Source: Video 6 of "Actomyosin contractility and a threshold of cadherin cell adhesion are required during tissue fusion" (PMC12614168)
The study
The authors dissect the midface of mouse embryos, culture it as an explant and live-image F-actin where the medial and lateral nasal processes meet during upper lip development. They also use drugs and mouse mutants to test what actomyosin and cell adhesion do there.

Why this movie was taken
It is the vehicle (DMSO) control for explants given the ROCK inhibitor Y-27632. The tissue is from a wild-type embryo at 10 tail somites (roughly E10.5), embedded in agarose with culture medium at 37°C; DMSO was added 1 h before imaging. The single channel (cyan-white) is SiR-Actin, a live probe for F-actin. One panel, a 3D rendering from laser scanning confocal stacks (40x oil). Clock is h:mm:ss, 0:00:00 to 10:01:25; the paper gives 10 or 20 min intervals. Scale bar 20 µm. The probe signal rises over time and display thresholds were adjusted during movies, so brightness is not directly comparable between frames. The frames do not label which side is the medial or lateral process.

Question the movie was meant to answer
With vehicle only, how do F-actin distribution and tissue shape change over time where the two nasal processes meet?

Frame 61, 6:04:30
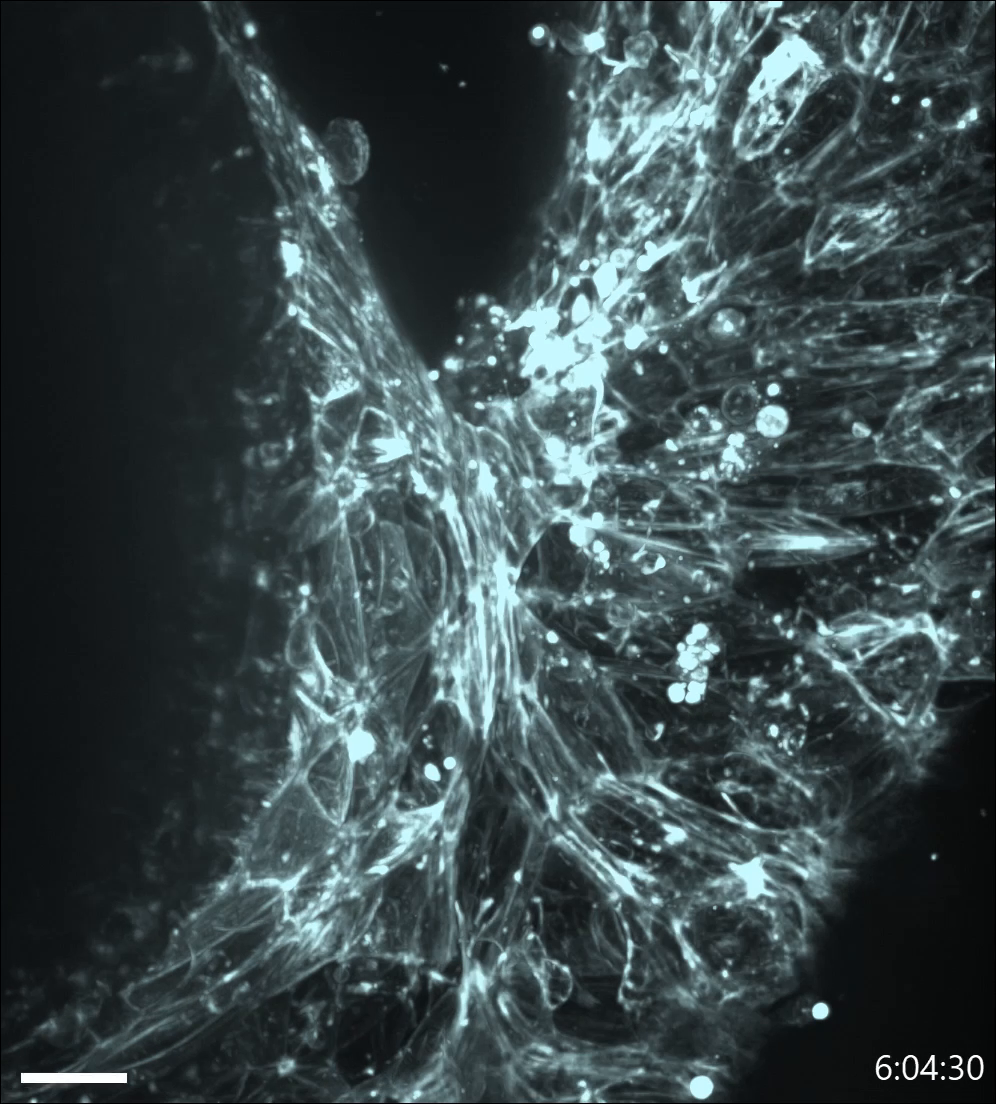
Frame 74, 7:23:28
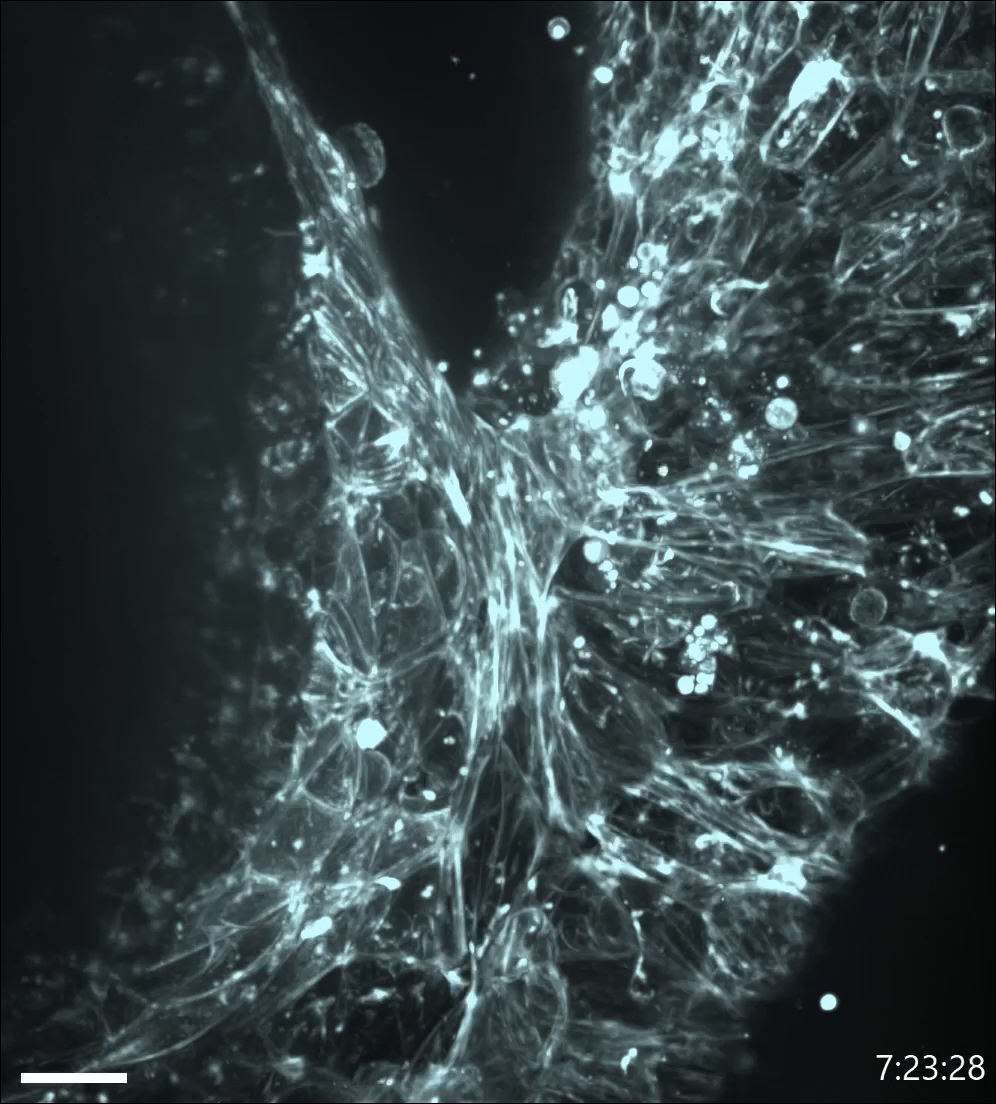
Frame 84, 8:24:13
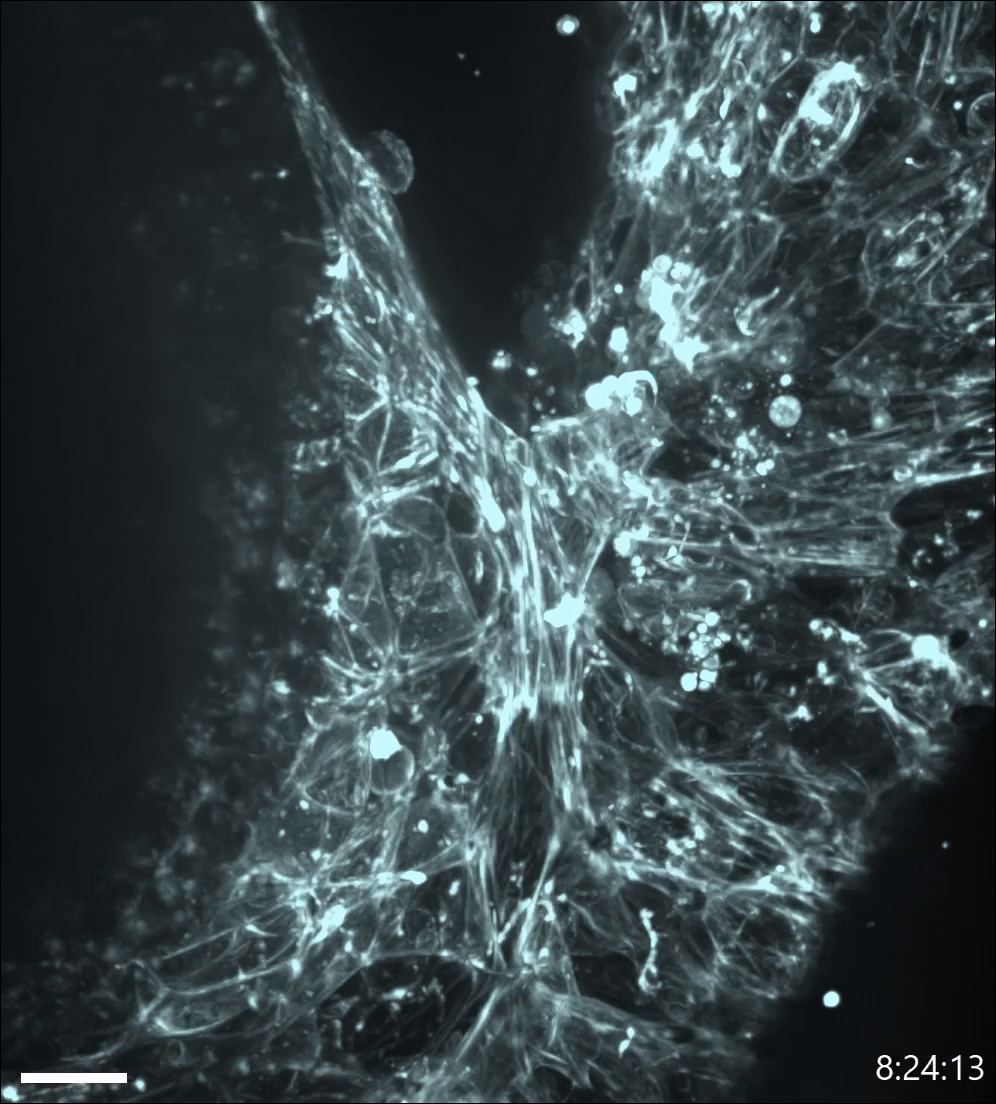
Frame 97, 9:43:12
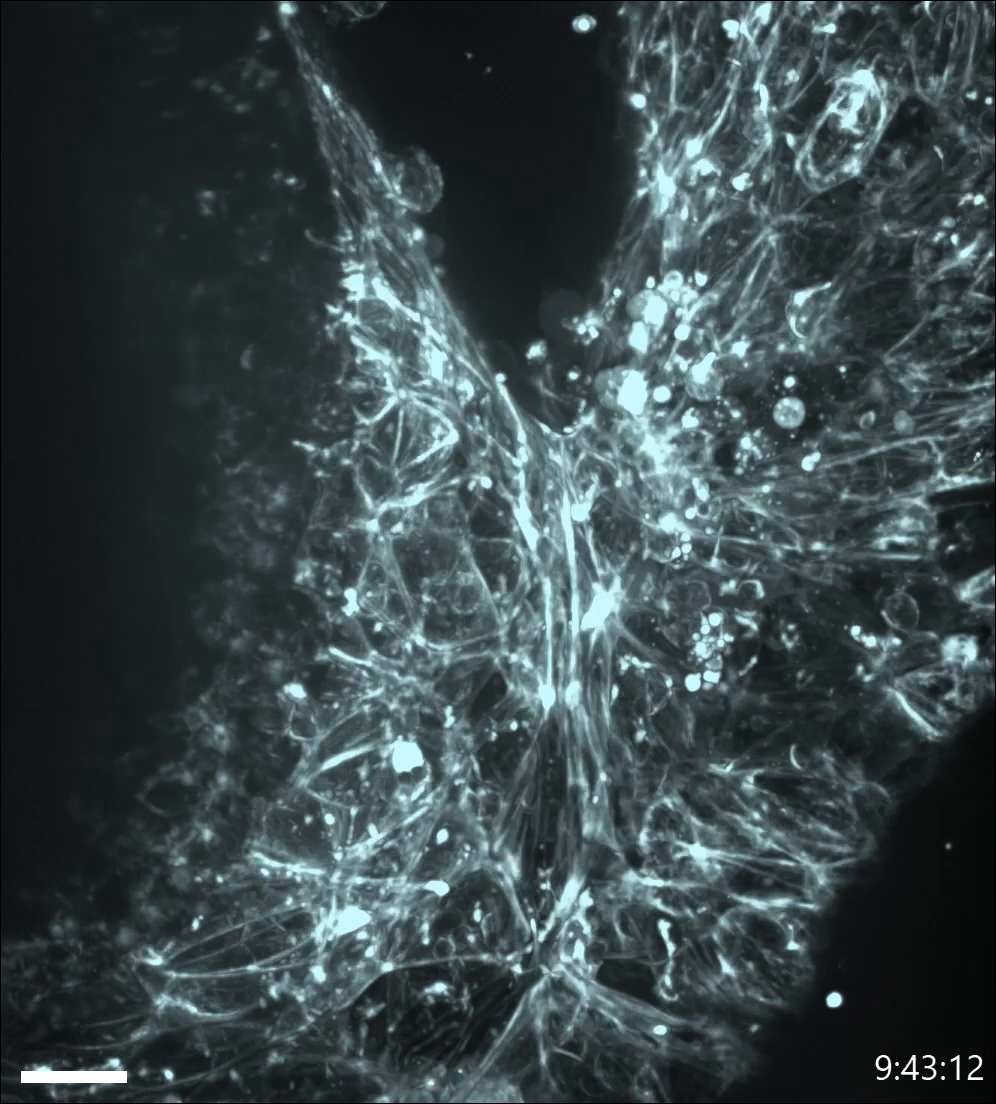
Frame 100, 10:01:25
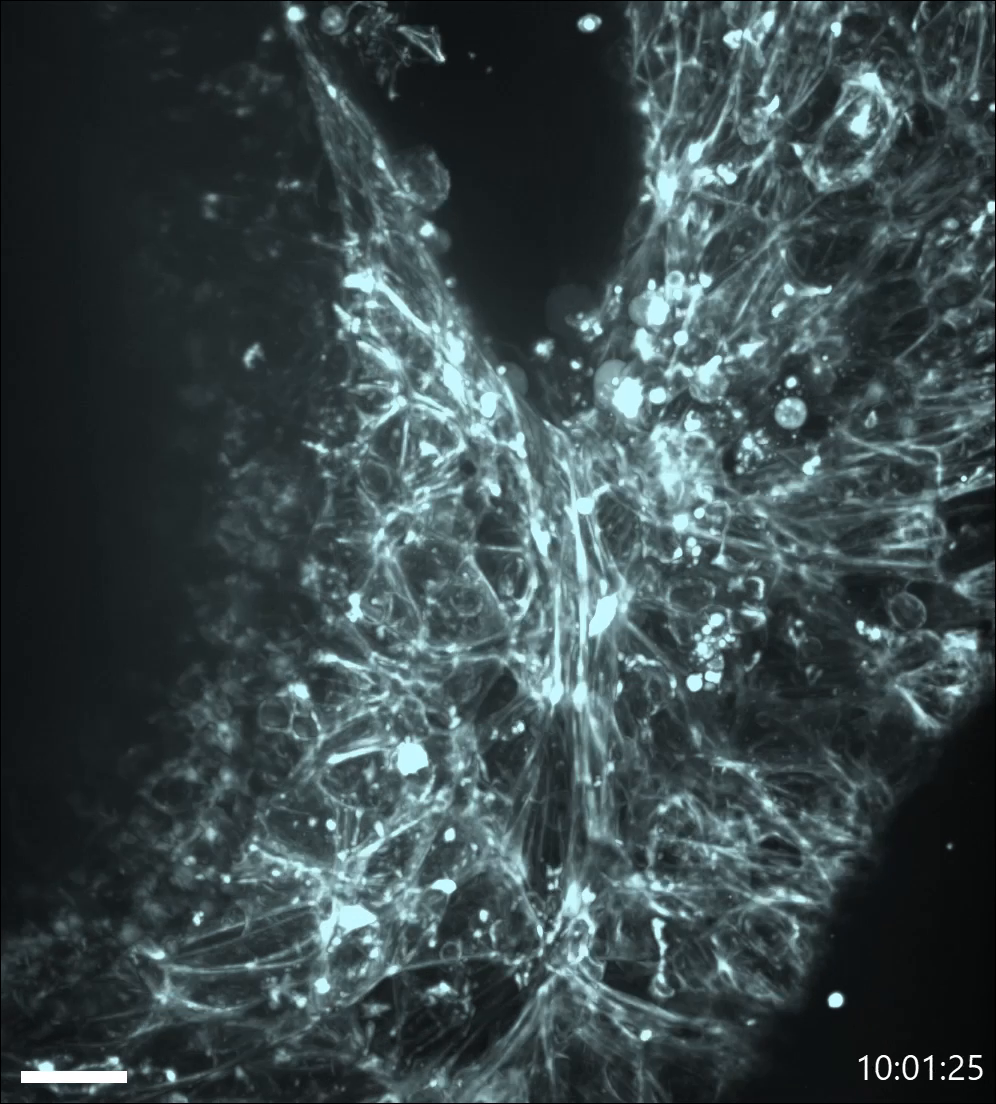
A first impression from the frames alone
The seam cables are continuous with one process's edge but not visibly with the other's. Seen: from about 5:40, long bundles along the poorly resolved process's edge run straight into the seam band as one gently curved array. The packed-cell edge of the flat-sheet process ends at the notch in short, disordered actin and debris. At the start the two edges formed a more symmetrical V. Inference: the seam band may be largely an extension of one process's marginal cable, so pulling would be one-sided. That fits the later sideways shift of the seam better than a symmetrical zipper. Debris and the different viewing angles of the two edges could hide a matching cable.

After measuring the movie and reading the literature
One lip edge looks cabled; not consistently one-sided
In this one explant, actin bundles along the edge of the medial nasal process run smoothly into the fusion seam while the lateral edge looks disordered near the notch, but only this one of four explants without inhibitor showed that imbalance at every time point measured, and whether one side pulls harder was not tested.

What is missing comes first. One-sided pulling would need each edge cable cut, myosin imaged, and both edges viewed squarely in several explants. None of that can be done with these movies. The one indirect test available went against the idea: from 5 to 10 h the seam moves about 15 µm sideways, but notch, medial edge and lateral sheet move with it (9-17 µm). Earlier, landmarks did separate, so common drift covers only the late shift.

What is seen is real for this explant. The left edge is the medial nasal process, the right the lateral. Within 2-25 µm of the notch, fibres follow the medial edge (0.42-0.64) more than the lateral edge (0.01-0.26) at 5 of 5 time points. Medial values exceed random tissue patches 5 of 5 times, narrowly at the end; lateral values never do. Farther out the gap is smaller and vanishes at two of the five times.

The first reader's details need correcting. The medial array is there by 1-2 h, not from 5:40, and a lateral strand also enters the notch then. The V is nearly symmetric at 4 h and 5:40 and lopsided only late; the start could not be measured. Debris later covers 24-35% of the lateral stretch, but debris alone does not explain the gap: it exists at frames 21 and 41 when debris is light, and pasted debris left the medial edge ahead in 25 of 25 placements. The medial edge is also seen more edge-on, which could bundle its fibres in projection; that is untested.

Does it repeat? Medial is ahead at every measured time in 1 of 4 explants without inhibitor, this one. The other vehicle control is slightly lateral-led in 2 of 2 frames and shows cables from both sides. The 10-somite explant reverses and has strong lateral cables. The 16-somite explant favours medial early, then lateral slightly near the notch, though medial stays ahead farther out. So some medial lead appears in 3 of 4, which counts against dismissing it. Single inhibitor movies also have an aligned medial edge, so alignment does not report successful pulling.

The paper says cables spread through both processes, are richest laterally and vary between embryos; its Fig. S1D shows this explant without remarking on the edge. Edge cables starting at a fusion point are known in mouse neural tube closure. What remains new is a small, single-explant note: here the medial edge is the tidier one near the notch. The cause is unknown.

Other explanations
1) Real structural difference near the notch in this explant as the main cause, about 20%. For: 5 of 5 time points, gap present when debris was low (frames 21, 41), 25 of 25 paste placements. Against: early lateral strand; viewing angle uncontrolled.
2) General rule that the seam is an extension of the MNP marginal cable, pulling one-sidedly, about 5%. For: 3 of 4 explants without inhibitor favour MNP at some time; Video 3 far zone both times. Against: 1 of 4 at all times; Video 4 0 of 2; Video 2 reverses; LNP-rich actin in the paper; late seam shift is common motion. Pulling itself untested, so not disproved.
3) Debris alone, about 5%. For: 24-35% late lateral debris. Against: a check and the early gap.

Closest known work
PMC12614168 (source, opened): same explant and cables; cables in both processes with LNP enrichment. Left as new: only the note that, in 1 explant, the medial edge is the more aligned near the notch.
PMC7008250 (nearest other paper; opened by passages): mouse spinal closure, actomyosin cable originating at the fusion site and running along the neural fold edges. Same: edge cable continuous with a fusion point. Differs: neural tube; described along the folds, no one-sided claim in the passages read.
PMC13754217 (opened by passages): supracellular cables at the neuropore rim and a V-shaped zippering point. Same: rim cable at a V notch. Differs: neural tube. It cites work on contractile asymmetry (PMC7458479) and asymmetric hindbrain closure (PMC8126771); neither opened, leads only.
PMC4388528 (abstract only): palate fusion requires Rho kinase-dependent contractility.

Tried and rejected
Single-threshold notch outline failed in many frames; a tissue-scaled one worked from frame 41, earlier MNP tilts spoiled. Alignment was repeated with ±2 µm shifts, random patches and pasted debris. Debris-only explanation, held more strongly at first, was weakened by a check. Brightness not compared over time. Edges hand-drawn; one or two frames per sister movie, no statistics between explants. Patch and paste controls were run on the main movie only. Viewing angle has no test here. Video 1 and Table S3 not read.

